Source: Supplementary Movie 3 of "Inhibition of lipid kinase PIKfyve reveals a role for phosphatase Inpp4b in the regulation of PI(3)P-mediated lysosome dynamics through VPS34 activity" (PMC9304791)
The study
The authors compare immortalised mouse embryonic fibroblasts with Inpp4b (a phosphoinositide 4-phosphatase) and without it, treated with vehicle or with apilimod, a drug that inhibits the lipid kinase PIKfyve, and examine lysosome size, number, dynamics and function.

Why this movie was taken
It is one of four live recordings (both genotypes, each with vehicle or apilimod) used to track individual lysosomes. This one shows Inpp4b−/− fibroblasts given vehicle only, so no apilimod. Before filming, the cells were fed Lucifer Yellow, a fluorescent dye taken up by endocytosis that accumulates in lysosomes (shown in green). Nothing else is labelled. Single panel; spinning disc confocal microscopy at 37 °C, 60× objective, a single z-plane, one image every 20 s for 15 min. The printed clock runs from 00:00:00 to 00:15:02. Scale bar 8 µm. Many file frames are repeats (about 48 distinct images).

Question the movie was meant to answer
How do dye-labelled lysosomes in these cells move, meet and separate over 15 min, and how often does one particle split into two?

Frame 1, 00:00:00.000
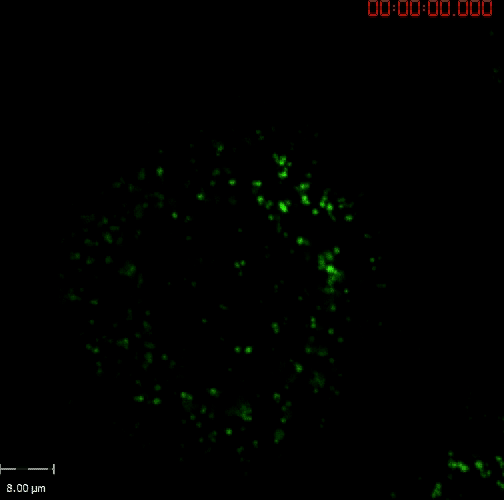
This fibroblast has taken Lucifer Yellow up from the medium by endocytosis and delivered it to its lysosomes, so the dye marks the lumen of these compartments, not their membranes. In mammalian cells generally, motors carry lysosomes along microtubules, and the organelles mix contents by kiss-and-run or full fusion, then restore their number by fission and tubulation. PIKfyve supports that balance by converting PI(3)P to PI(3,5)P2; when it is blocked, lysosomes coalesce into fewer, larger ones. Inpp4b makes PI(3)P from PI(3,4)P2, so the experiment asks whether lysosome dynamics change without it. Here PIKfyve is not inhibited.

At the start, the cell holds well over a hundred separate lysosomes, mostly about 1 µm across or less, with no hugely swollen vacuoles. They form a broad ring around a dye-poor centre, probably the nucleus, with the few central ones perhaps lying above or below it. The brightest crowd together along one flank in irregular groups a few micrometres long, possibly near the microtubule-organising centre, though no marker shows this. Elsewhere, neighbours sit as close pairs. One frame cannot tell whether these are docked, dividing or merely adjacent, and dim lysosomes may hold less dye or lie out of focus. Part of a second loaded cell lies nearby.

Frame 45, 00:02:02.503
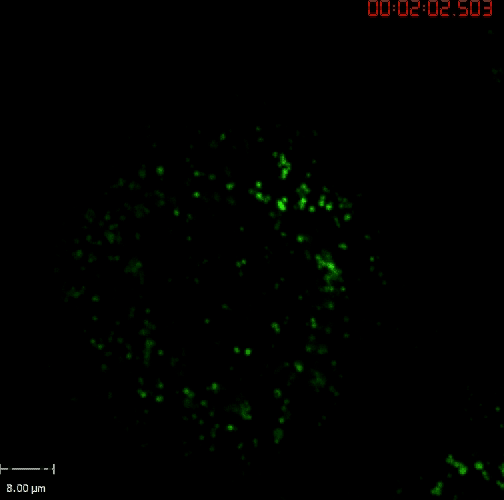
Two lysosomes stretch or shed thin, dye-filled extensions in these two minutes, although most lysosomes only jostle by less than about a micrometre and are probably tethered or confined. On the bright flank, a bright lysosome carries a dim tail joined to it through 1:22. By 1:42 the tail is a separate rod about 1.7 µm long and 0.5 µm wide, with a dye-free gap behind it. This is a good candidate for fission of a lysosomal tubule, but the tail was there from the first image, so a rod-shaped neighbour letting go is also possible. A second tail, on the adjacent lysosome, pinches to a separate body by about 0:42.

On the opposite flank, the bright half of a two-part lysosome moves off from 1:02 and ends about 2.6 µm from its dimmer partner, with a thin dim strand between them. That looks like a tubule drawn out between the two, perhaps pulled by a motor. Nearby, dim signal becomes a streak about 4 µm long by 0:22, either a tubule or several lysosomes in a row.

In the uppermost cluster, two groups join into a chain by about 0:40 with members still distinct, which suggests contact. The pairs near the cell centre stay double. Lysosomes on the dimmer flank shift together by about half a micrometre, suggesting slight deformation of the cytoplasm.

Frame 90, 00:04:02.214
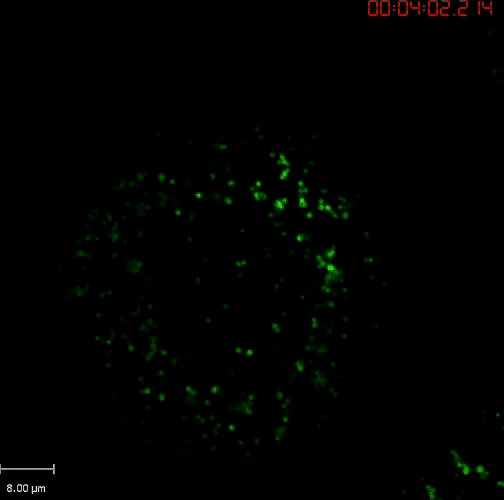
The rod that parted from its bright lysosome behaves as a separate body and then comes back. It lies free until about 3:02, shifts more than 1 µm farther off by 3:22, returns as a rounder body at 3:42 and touches the bright lysosome again through a dim bridge at 4:02. Its independent movement shows that it had really separated, so tubule fission remains plausible, while the return shows that such partings can be followed by renewed contact; the dye cannot tell docking from fusion.

Elsewhere contacts also change within clusters. The large flank cluster is compact at first, then opens over the second minute into a brighter core with short arms, which loosening of docked neighbours explains more simply than fission. Bright lysosomes in the upper group line up as a chain, and the older chain above them thins at its bridge from 3:42. On the dimmer flank, the thin strand still links the bright and dim lysosomes that had drawn apart.

The long dim streak stays straight until about 3:40, then looks kinked and beaded, favouring a row of lysosomes, though a tubule starting to fragment is possible. The central pairs stay double, supporting stable tethering. Lysosomes along the dimmer flank shift slightly inward together, probably carried by deforming cytoplasm.

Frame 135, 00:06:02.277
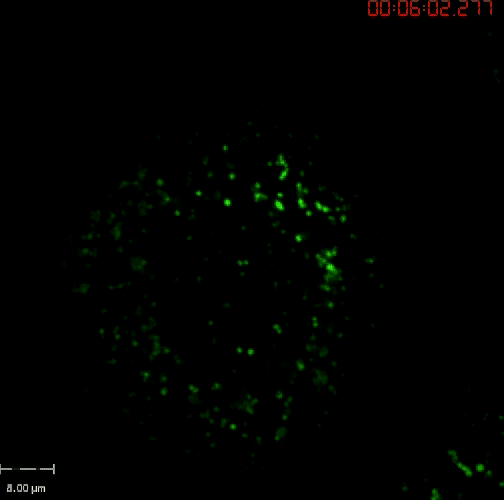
Lysosomes meet and part repeatedly in the bright upper group. A small lysosome beside a larger one becomes inseparable from it by 4:42, stretches the shared outline by 5:22 and stands clear, about 1.5 µm away, from 5:42. Because two bodies were already visible at 4:02, docking and release, or perhaps kiss-and-run, fits better than new fission. Lucifer Yellow fills both lumens, so it cannot show whether they exchanged contents. Lower on this flank, the rounded body that had come back to its bright lysosome parts from it again by 4:22.

The uppermost chain almost parts around 5:02 and is bridged again by 5:42, as loosely docked neighbours would be. Beside it, a small lysosome that had sat still starts to move, covering just over 1 µm in the last 20 s. An angular cluster becomes a short bar, again probably through changed contacts. The dim streak on the opposite flank looks shorter and blotchier, and a round neighbour comes to touch it, so its kink was not the start of clear fragmentation.

Lysosomes on the dimmer flank move another 0.4–0.8 µm inward together and those along the lower edge about 0.4 µm, while both central pairs stay nearly fixed. This shared drift supports slow local deformation or retraction of the cytoplasm rather than separate motor-driven runs.

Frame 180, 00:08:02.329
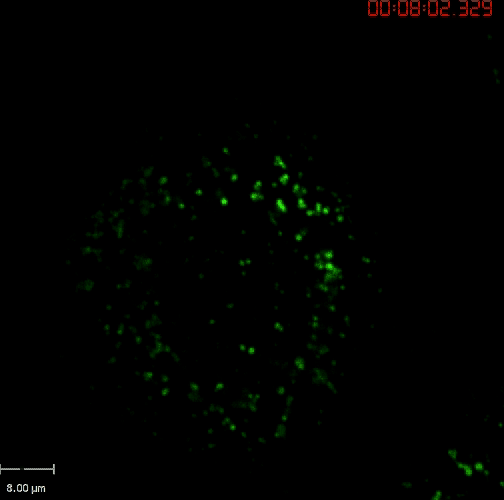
A small lysosome makes a directed run and meets a larger neighbour. Having started just before this interval beside the uppermost chain, it advances 2.7 µm in the 20 s to 6:22, about 4 µm from its resting place within 40 s. By 7:02 it is indistinguishable from the lower member of the chain, and a similar small body stands apart again at 8:02. The step is long enough for motor transport, and the brief union fits docking or kiss-and-run, though identity is not certain at 20 s spacing and the dye cannot show content exchange.

The chain itself parts by 7:02, as that meeting occurs, leaving two bodies about 2.5 µm apart, centre to centre, at 8:02. Because it was assembled from two visible groups, undocking explains this better than fission. The small lysosome that had left its larger neighbour meets it again by 7:22 and shares an elongated outline. The short bar resolves into two distinct lysosomes by 6:42; it was already lobed, so separation of touching neighbours is likely.

The large flank cluster opens into rounder, separable bodies. The dimmer flank drifts another 0.4–0.5 µm inward and the lower edge about 0.3 µm, so the cytoplasm is still deforming on that side.

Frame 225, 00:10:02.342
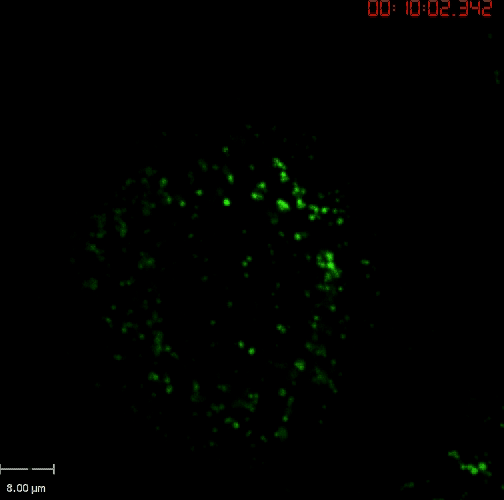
The small lysosome that had just come away from the uppermost group makes another long step, about 3.2 µm in the 20 s to 8:22, and then stays almost still. If it is the same organelle, it alternates between runs and pauses, as motor-driven lysosomes on microtubules commonly do. Most other lysosomes only adjust their contacts.

The lower pair near the cell centre, briefly about 1.4 µm apart at 8:02, is back near its usual 1.7 µm by 8:42 and reaches about 1.8 µm. Both bodies stay distinct, so this is jostling or a slack tether, not fission. The large flank cluster holds together as a knot of touching lysosomes around a dimmer centre. Just above it, the middle member of a bright trio resolves into two smaller lobes by 10:02, while the outer two persist. This is a candidate split, but it may be an overlapping pair coming apart. In the uppermost group, the two separated bodies close back to about 2 µm and a faint bridge reappears.

On the dimmer flank, the dim remnant of the two-part lysosome leaves its first bright partner and lines up with another by 9:22. This flank moves inward another 0.3–0.5 µm while the bright flank barely moves, supporting continued one-sided deformation or retraction. No swollen vacuoles appear.

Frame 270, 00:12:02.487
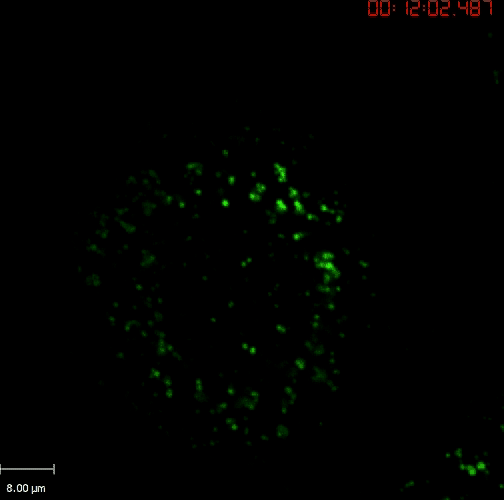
A lysosome along the upper edge runs several micrometres. This moderately bright organelle creeps slowly until about 11:22, then speeds up, covering roughly 4.5 µm in all and about 2.2 µm between the last two images. It elongates by 11:42 and ends as an arch beside a dimmer lysosome. The acceleration and direction suggest motor transport along a microtubule, which could stretch the organelle, although the arch may be two docked lysosomes.

The candidate split at 10:02 is not supported: the two small lobes crowd back together and by about 10:42 look like one compact body, so an overlapping pair or transient contact is likelier. That body then leaves its former neighbour and presses against a larger bright lysosome, from which it cannot be told apart at 12:02. The loosened central pair closes from about 1.8 to 1.3 µm, favouring an elastic tether or confined jostling. The uppermost chain parts briefly at 10:42 and is firmly bridged again from 11:02. The large flank cluster remains a lobed knot. Most meetings and partings here look reversible, and I see no unambiguous fission in this interval.

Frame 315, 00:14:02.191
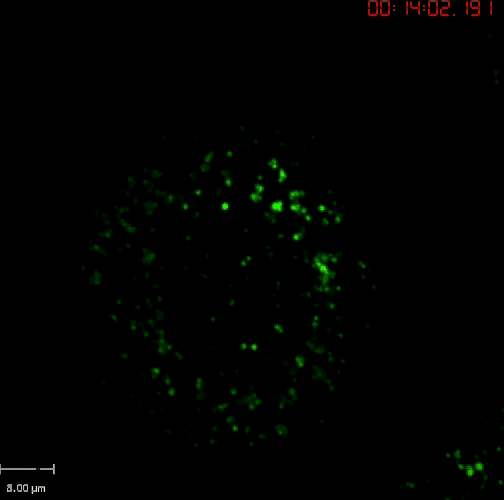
A second lysosome on the bright flank sheds a dim extension. It carries a tail about 1 µm long at 12:22; by 12:42 it is a bare round body with a dye-free gap beside it, while the dim lysosome beyond has become larger and brighter. The tail may have broken off and joined that neighbour. It had long been a dim lobe beside the bright body, however, so a docked neighbour changing partners is equally possible, and the dim body also keeps brightening, perhaps as it enters the focal plane.

The upper-edge run ends: the arch moves about 2 µm further by 12:42, then halts as two bodies in line, one brighter and one dimmer, still nearly touching. This favours two docked lysosomes over one stretched organelle. The compact body that had merged with a larger bright lysosome is distinct again by 13:02, another meeting and parting. A neighbouring bright lysosome rounds up at 13:02 and gains about a quarter in dye signal, so it may have docked or fused with another lysosome or come into better focus.

The uppermost chain opens again by 13:22, its members about 2.3 µm apart. The lower central pair closes to about 1 µm around 13:02, then relaxes to about 1.5 µm. The dimmer flank drifts inward only about 0.2 µm, so its movement is slowing.

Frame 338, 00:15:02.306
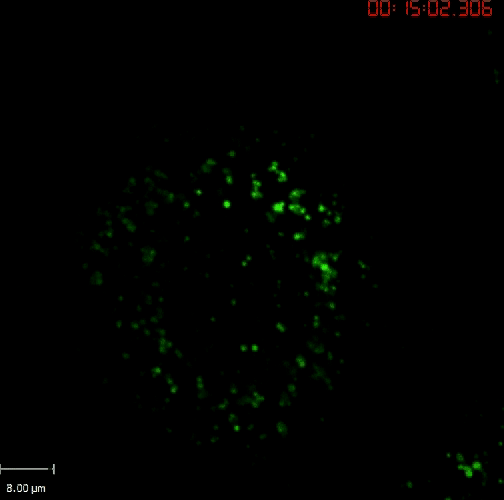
The lysosomes end the recording changing contacts within small neighbourhoods, with no further long run in this last minute and no new split. The uppermost chain closes again by 14:42 as a bridge reappears between its members, so this opening too was reversible undocking rather than fission. Just below it, a small lysosome and its two brighter neighbours swing by up to 1 µm into a straighter row, as touching organelles would on a shared tether or track. Both central pairs keep close to their usual spacing. The large flank cluster stays a lobed knot, and the dimmer flank creeps inward slightly.

Across 15 minutes, most partings can be explained by pre-existing neighbours separating. The better fission candidates are the tails and strands: the rod that left a bright lysosome by 1:42, the two-part lysosome drawn out from 1:02, and the tail lost by 12:42. None is proven, because each extension or partner was visible beforehand, so fission is probably infrequent but not absent. Fast events could be missed at 20 s in one plane, and full fusion cannot be excluded. No swollen vacuoles form, suggesting that this Inpp4b-null cell keeps lysosome size in balance while PIKfyve is uninhibited; whether its dynamics are altered needs the companion recordings.

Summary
This Inpp4b-null fibroblast holds well over a hundred Lucifer Yellow-loaded lysosomes in a ring around a dye-poor centre, probably the nucleus, with the brightest clustered along one flank. Generally, motors and tethers bring lysosomes together, while fusion and fission set their size and number. PIKfyve, which makes PI(3,5)P2, is uninhibited here; in other cells PI(3)P made by INPP4B feeds PIKfyve and promotes lysosome reformation through membrane tubules (PMC9531306).

Most lysosomes jostle locally by about a micrometre while contacts change. The uppermost chain forms by about 0:40, nearly parts at 5:02, opens by 7:02, is firmly bridged by 11:02, opens by 13:22 and closes by 14:42. Just below it, a small lysosome merges in outline with a larger one by 4:42, leaves by 5:42 and apparently returns by 7:22. A few lysosomes run several micrometres, likely on microtubules. Some carry thin tails or strands, and a rod about 1.7 µm long separates from one bright lysosome by 1:42. Two central pairs remain double throughout. Lysosomes on the dimmer flank drift inward by about 2–6 µm in total. No swollen vacuoles appear, so lysosome size seems balanced in this cell.

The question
The movie answers partly. It shows movement and contact well: mostly confined jostling, a few long runs (about 4 µm at 5:42–6:22, 3.2 µm at 8:02–8:22, and the upper-edge run at 10:02–12:42), and repeated meetings and partings.

It gives no reliable splitting rate. The best fission candidates are the rod that leaves its lysosome between 1:22 and 1:42, the two-part lysosome drawn out along a strand from 1:02, and the tail lost between 12:22 and 12:42. In each, the extension or partner was already visible, so undocking remains possible. The other candidates, at 5:42, 6:42 and 10:02, are better explained by separating neighbours. Fast or out-of-plane events could be missed at 20 s in one plane, and a lumenal dye alone cannot distinguish docking from fusion. Any effect of Inpp4b loss needs the companion recordings.

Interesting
1. A thin dye-filled tail parts from a bright lysosome, moves on its own, returns and touches it again at 4:02, then parts by 4:22. This could be a tubule severing and then kissing its parent, or a rod-shaped lysosome docking twice. The separation is clear, the common membrane is not. Test: label LAMP1 and image every second, with photoactivation of one lumen to see whether dye is shared.

2. Two central pairs stay together for 15 min. The lower pair's spacing varies between about 1 and 1.8 µm, and returns, as an elastic tether would allow. I am confident about the persistence but unsure of a tether, since crowding could confine them. Test: label ER and microtubules, image faster in three dimensions, and depolymerise microtubules.

3. The dimmer flank moves inward, by about 3 µm in its upper part and 4–6 µm in its lower part, and outlying lysosomes beyond the bright flank by about 1.5 µm, while the bright flank shifts about 1 µm. The drift slows after about 10 min. The cell may be retracting or rounding, unequally around its edge. The displacement is clear; its cause, including light stress, is not. Test: image a membrane marker, vary the light dose, and inhibit myosin II.

